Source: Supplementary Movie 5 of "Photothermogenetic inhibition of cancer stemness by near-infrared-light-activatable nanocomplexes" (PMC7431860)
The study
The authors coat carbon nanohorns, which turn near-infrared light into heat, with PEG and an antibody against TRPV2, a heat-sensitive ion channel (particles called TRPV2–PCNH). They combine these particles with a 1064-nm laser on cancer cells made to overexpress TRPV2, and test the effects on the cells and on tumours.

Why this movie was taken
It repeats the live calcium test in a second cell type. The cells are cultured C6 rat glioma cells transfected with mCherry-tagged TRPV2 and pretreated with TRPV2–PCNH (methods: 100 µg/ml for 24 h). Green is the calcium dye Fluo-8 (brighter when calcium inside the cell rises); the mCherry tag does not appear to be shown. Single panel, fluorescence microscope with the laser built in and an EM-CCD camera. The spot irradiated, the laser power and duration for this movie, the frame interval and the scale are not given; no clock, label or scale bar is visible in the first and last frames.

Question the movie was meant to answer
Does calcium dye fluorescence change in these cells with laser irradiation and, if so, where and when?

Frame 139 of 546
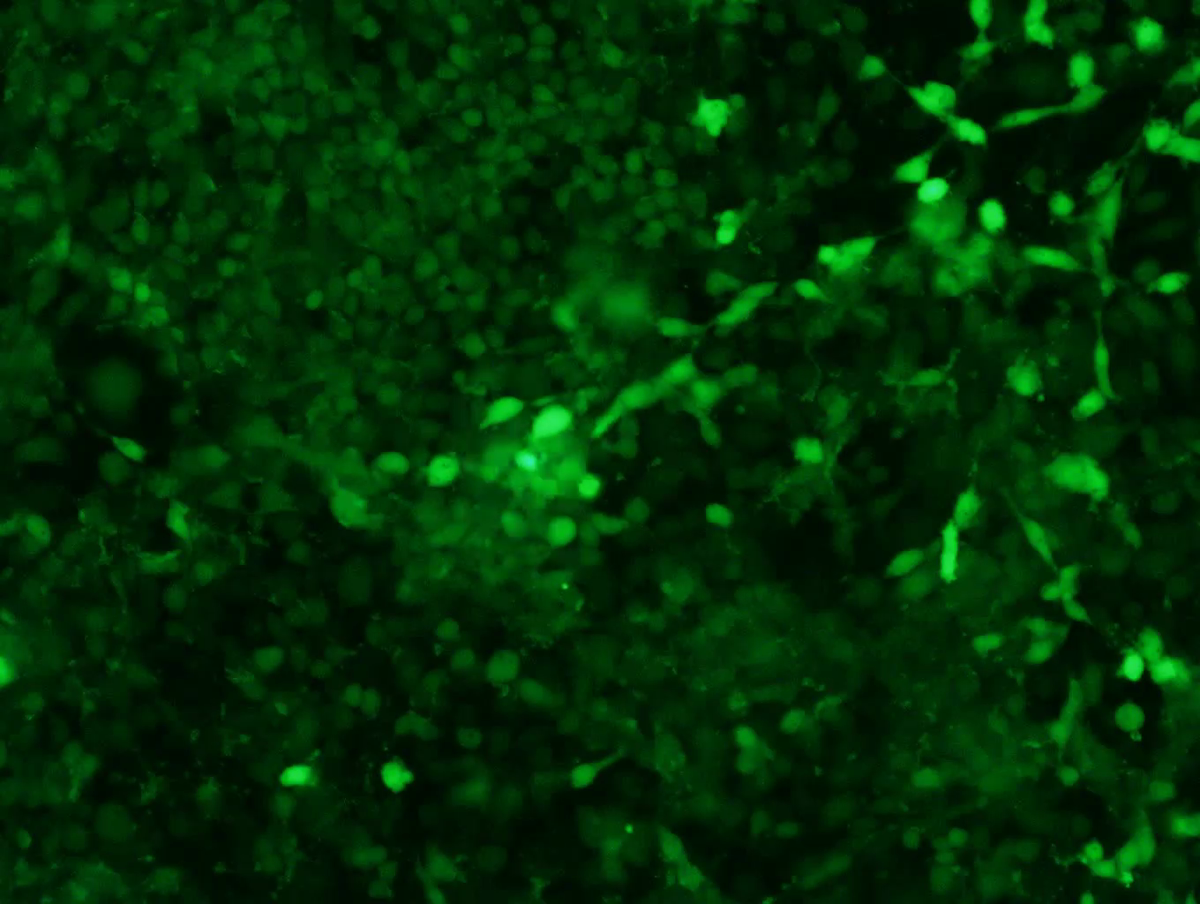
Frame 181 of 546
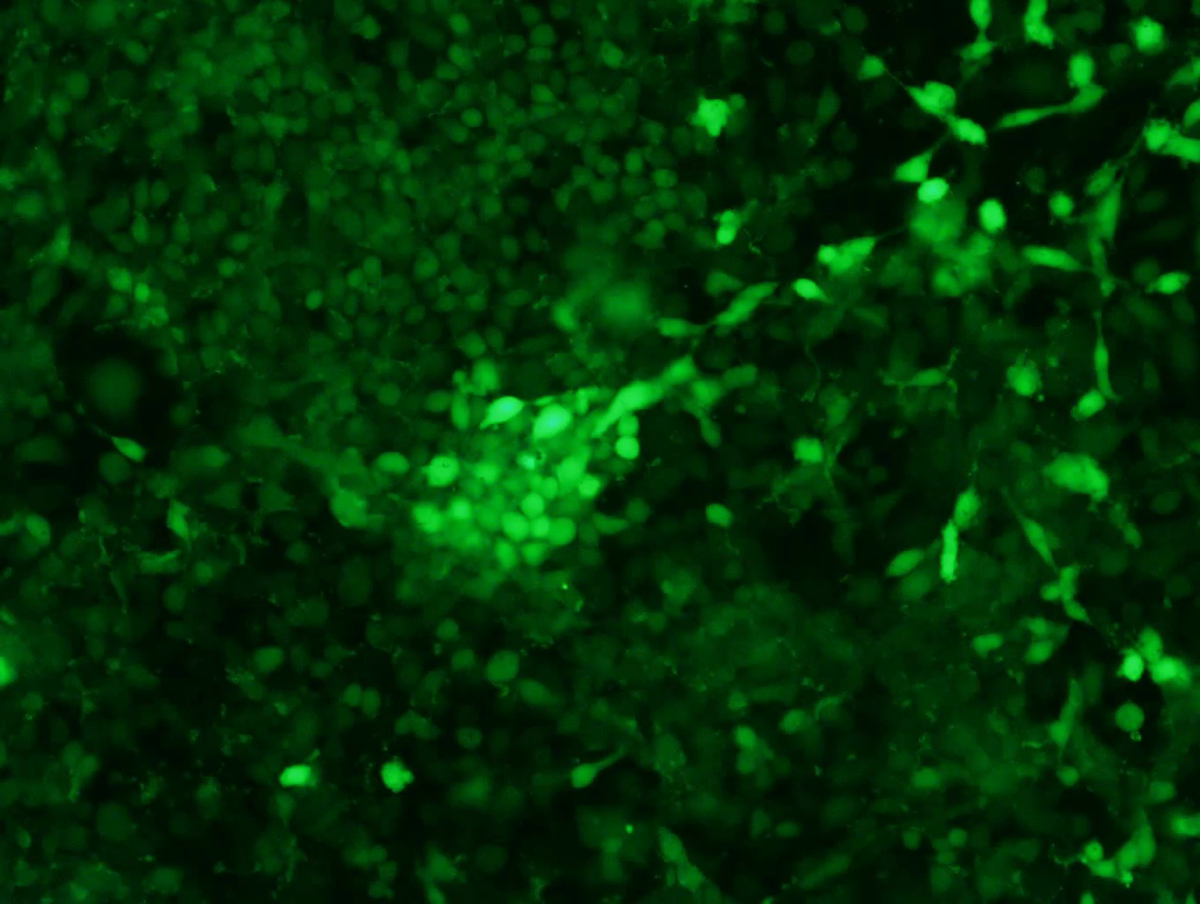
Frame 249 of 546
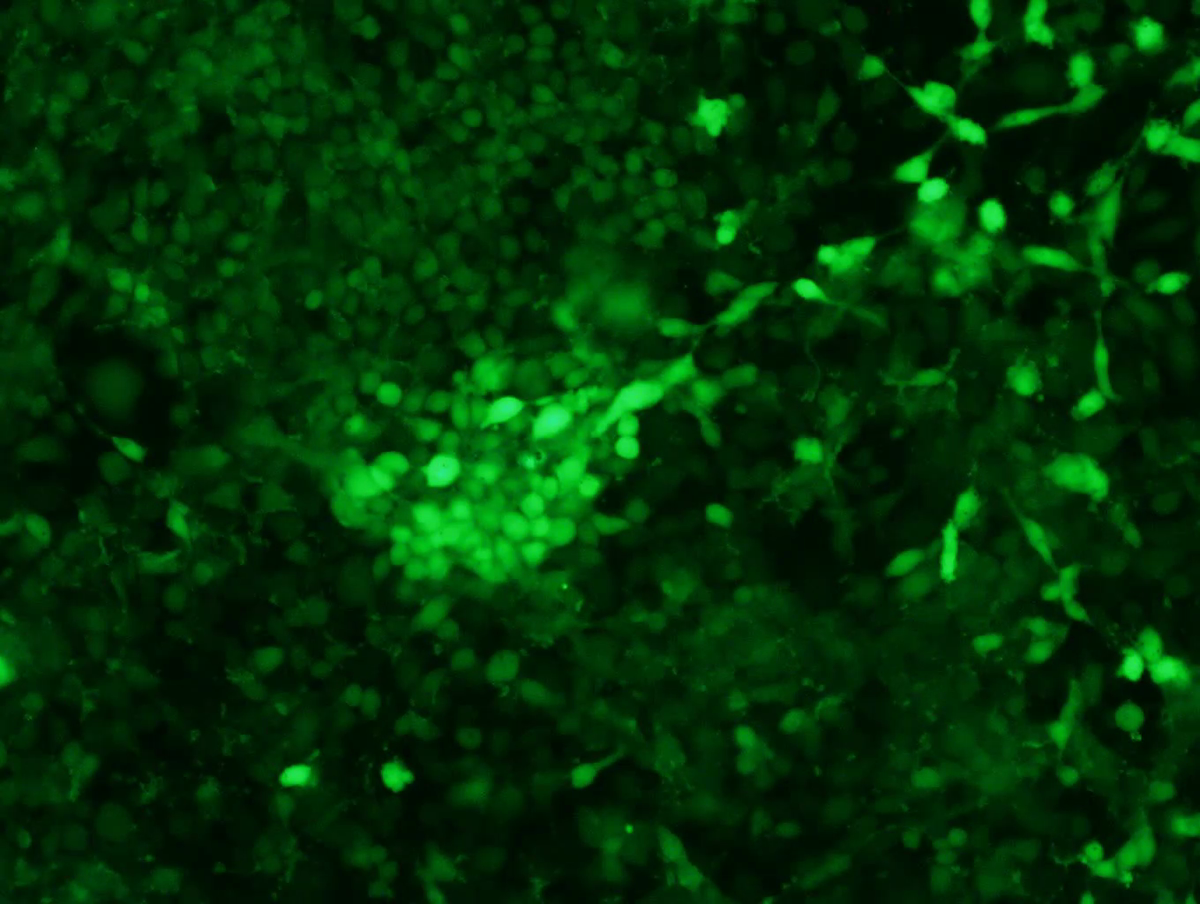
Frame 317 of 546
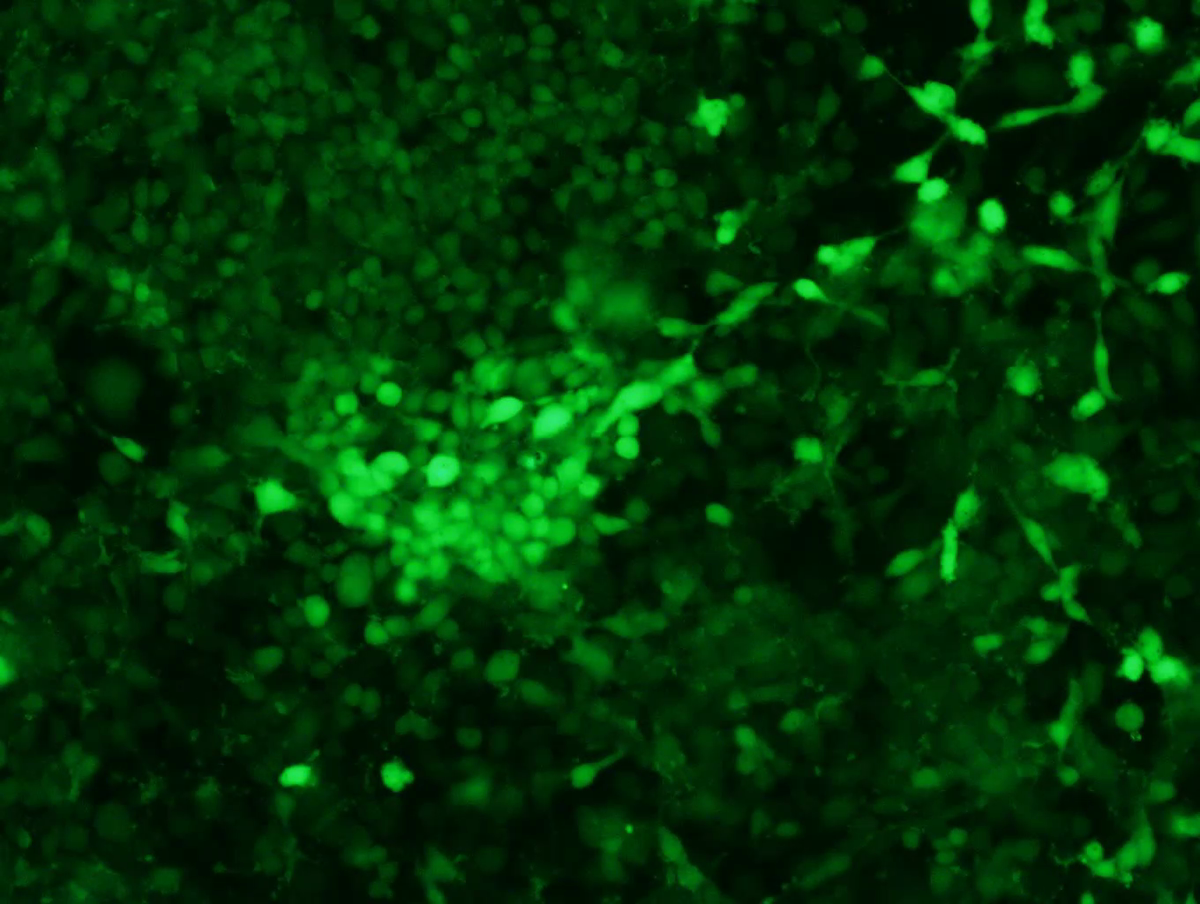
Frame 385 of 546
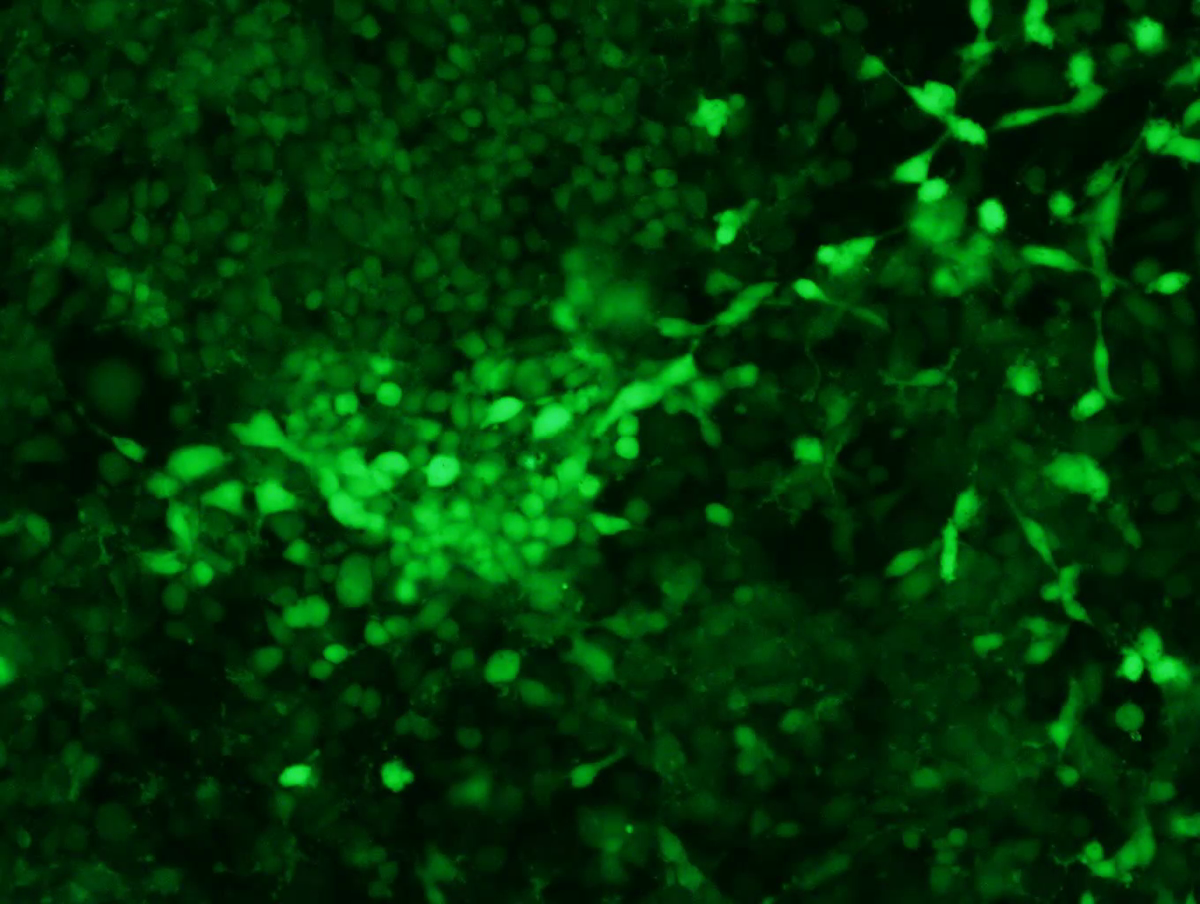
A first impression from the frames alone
One cell at the focus becomes an irregular, very bright body with dark specks and leaves a lasting dark gap. Seen: a dim spot between the oval cells is slightly brighter at 109, an irregular bright body with dark specks is there at 125, it is compact and very bright at 139, and a small bright remnant beside a dark gap persists to the end. Neighbouring cells keep their outlines. Inference: one cell probably blebbed or ruptured, or a bubble or hot nanohorn clump formed, and it may be the source of the later wave. One injured cell starting a response in many neighbours would change how the channel-specific effect is read.

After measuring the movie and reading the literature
Visible disruption at laser focus during calcium response
In one movie, while the laser was on, cell material at its focus flashed, looked broken up for a fraction of a second and left a lasting bright remnant beside a tiny new dark spot, and the calcium wave spread from that same place, so the movie alone cannot tell whether damage or the heat-sensitive channel started the wave.

What cannot be tested comes first. Whether a membrane broke, and whether that caused the wave, needs a viability dye, brightfield and blockers of ATP, gap junctions and TRPV2; none exists for this movie. The claim rests on one event in one C6 movie.

The event itself is real. Before the laser a dim patch lies just below the right-hand oval cell. At frame 107 a small spot lights there, at 111 two round bodies are bright, at 119 a granular bright body replaces them, and at 123-125 it is ragged with dark specks. Fine texture at frame 123 is the field's largest, about 1.5 times that of a later ordinary calcium-bright cell. A compact bright remnant and a small dark spot with a crescent then last to the end. The spot was not a hole before (115 vs 110 in its ring) and is one afterwards (98 vs 147 at frame 264). It is about 2 µm wide and only 228th of 864 in darkness, so its evidence is that it is new. Two of three measured neighbours stay within 0.3 px; the right oval changes by about 3 px and its nearby process is no longer seen.

Distant cells dim 4-5% from frame 107 to about 135-139, as in three of three U2OS controls, which I take as the laser-on window. The dimming centre, the wave centre and the event lie within about 10 px. The printed cross is about 27 px away by eye. The disruption precedes calcium onset beyond about 30-45 px, but the first flash precedes the disruption.

Local photothermal injury is the best reading (about 0.7); a clump, bubble or focus change is not excluded. Injury as main source of the wave is about 0.3. In favour, one of five other movies (Movie 4) grows a bleb near its first calcium rise, though after the rise and about 200 px from the printed cross. Against, Movie 6 responds repeatedly without visible blebs in sampled frames, and the remnant keeps its dye. Movies 1-3 show neither injury nor response, so they cannot separate the two.

The paper reports the spread and suggests gap junctions; no passage I read discusses injury here. Its untransfected C6 row with particles seems to brighten slightly at the cross.

The kind is known: nanoparticle-mediated laser treatment gives blebs and an intercellular calcium wave (PMC4409398), as does single-cell laser wounding (PMC7029045). What is left is a caution about this recording: it does not by itself attribute the wave to TRPV2 and gap junctions.

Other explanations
1. Nanohorn clump or bubble with refractive distortion and no cell injury (about 0.15). For: dark specks, crescent round a dark spot, particles seen as black dots in Supp Fig 3a. Against: a pure vapour bubble should vanish when the laser stops (general knowledge); the spot lasts over 400 frames. A gas bubble or displaced clump is not excluded.
2. Ordinary calcium rise revealing out-of-focus cells plus a heat-induced focus or refractive shift (about 0.12). For: low correlation extends to 45 px, the round spots at 111 fade by 119, spot darkness is ordinary for the field. Against: spot absent before and present after; left oval and round cell keep position.
3. Compression artefact (below 0.03). Keyframes come every 33 frames; changes begin off keyframes and survive every later one.
4. For the wave: the authors' account, TRPV2 influx then gap-junction spread (about 0.5 as main source, compatible with injury). For: 3 of 3 U2OS control movies show no wave. Against exclusivity: no blocker or injury control, and untransfected C6 + particles in Supp Fig 3b seems to brighten a few cells at the cross (by eye, 1 panel row). Other routes such as store release by heat make up the rest.

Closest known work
NEAREST: PMC4409398 (opened, passages): pulsed laser on gold-nanoparticle-labelled cells gives membrane blebs, propidium uptake, a calcium rise and an intercellular calcium wave in adjacent cells, attributed to IP3/gap junctions or ATP. Same: particle-mediated laser disturbance with a wave. Differs: picosecond pulses, gold, canine cells, no TRPV2. Left as new: only this instance, carbon nanohorns with a 1-s 1064-nm exposure in TRPV2 cells.
PMC7029045 (opened, passages): laser membrane disruption of one keratocyte starts a wave in neighbours; ATP and/or gap junctions; TRPV1/TRPM8 blockers mostly little effect. Differs: deliberate wounding, no particle.
PMC11469046 (opened, passages): near-infrared heating of endocytosed plasmonic capsules gives calcium release and apyrase-sensitive spread, same in calcium-free medium, and proposed for TRPV1-negative cells. Differs: lysosomal source.
PMC5640625 (not opened, abstract opening): mechanically evoked astrocyte waves, gap junctions near and ATP far.
PMC7771078 and PMC13738708 (not opened, search opening): single-cell laser injury affects neighbours' calcium.

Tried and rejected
Rejected as causes: drift (0.3 px or less), clipping, keyframe splicing. A minimum-intensity search locked onto a neighbouring shadow at (546-551, 457-464), so a fixed 2-px spot and ring was used. The dark spot as an outlier in darkness failed: rank 228 of 864. Correlation as an injury score is confounded by calcium brightening: lower values exist at 20-45 px, and in Movie 4 its worst site (836,334) was not the bleb. Movie 2's lowest value (0.65) shows it also falls without a response. Movie 4's control-cell dimming gave no gradient to locate the laser. Dimming fit for 127-130 is poorly constrained (width 460 px), so only 111-126 is used.

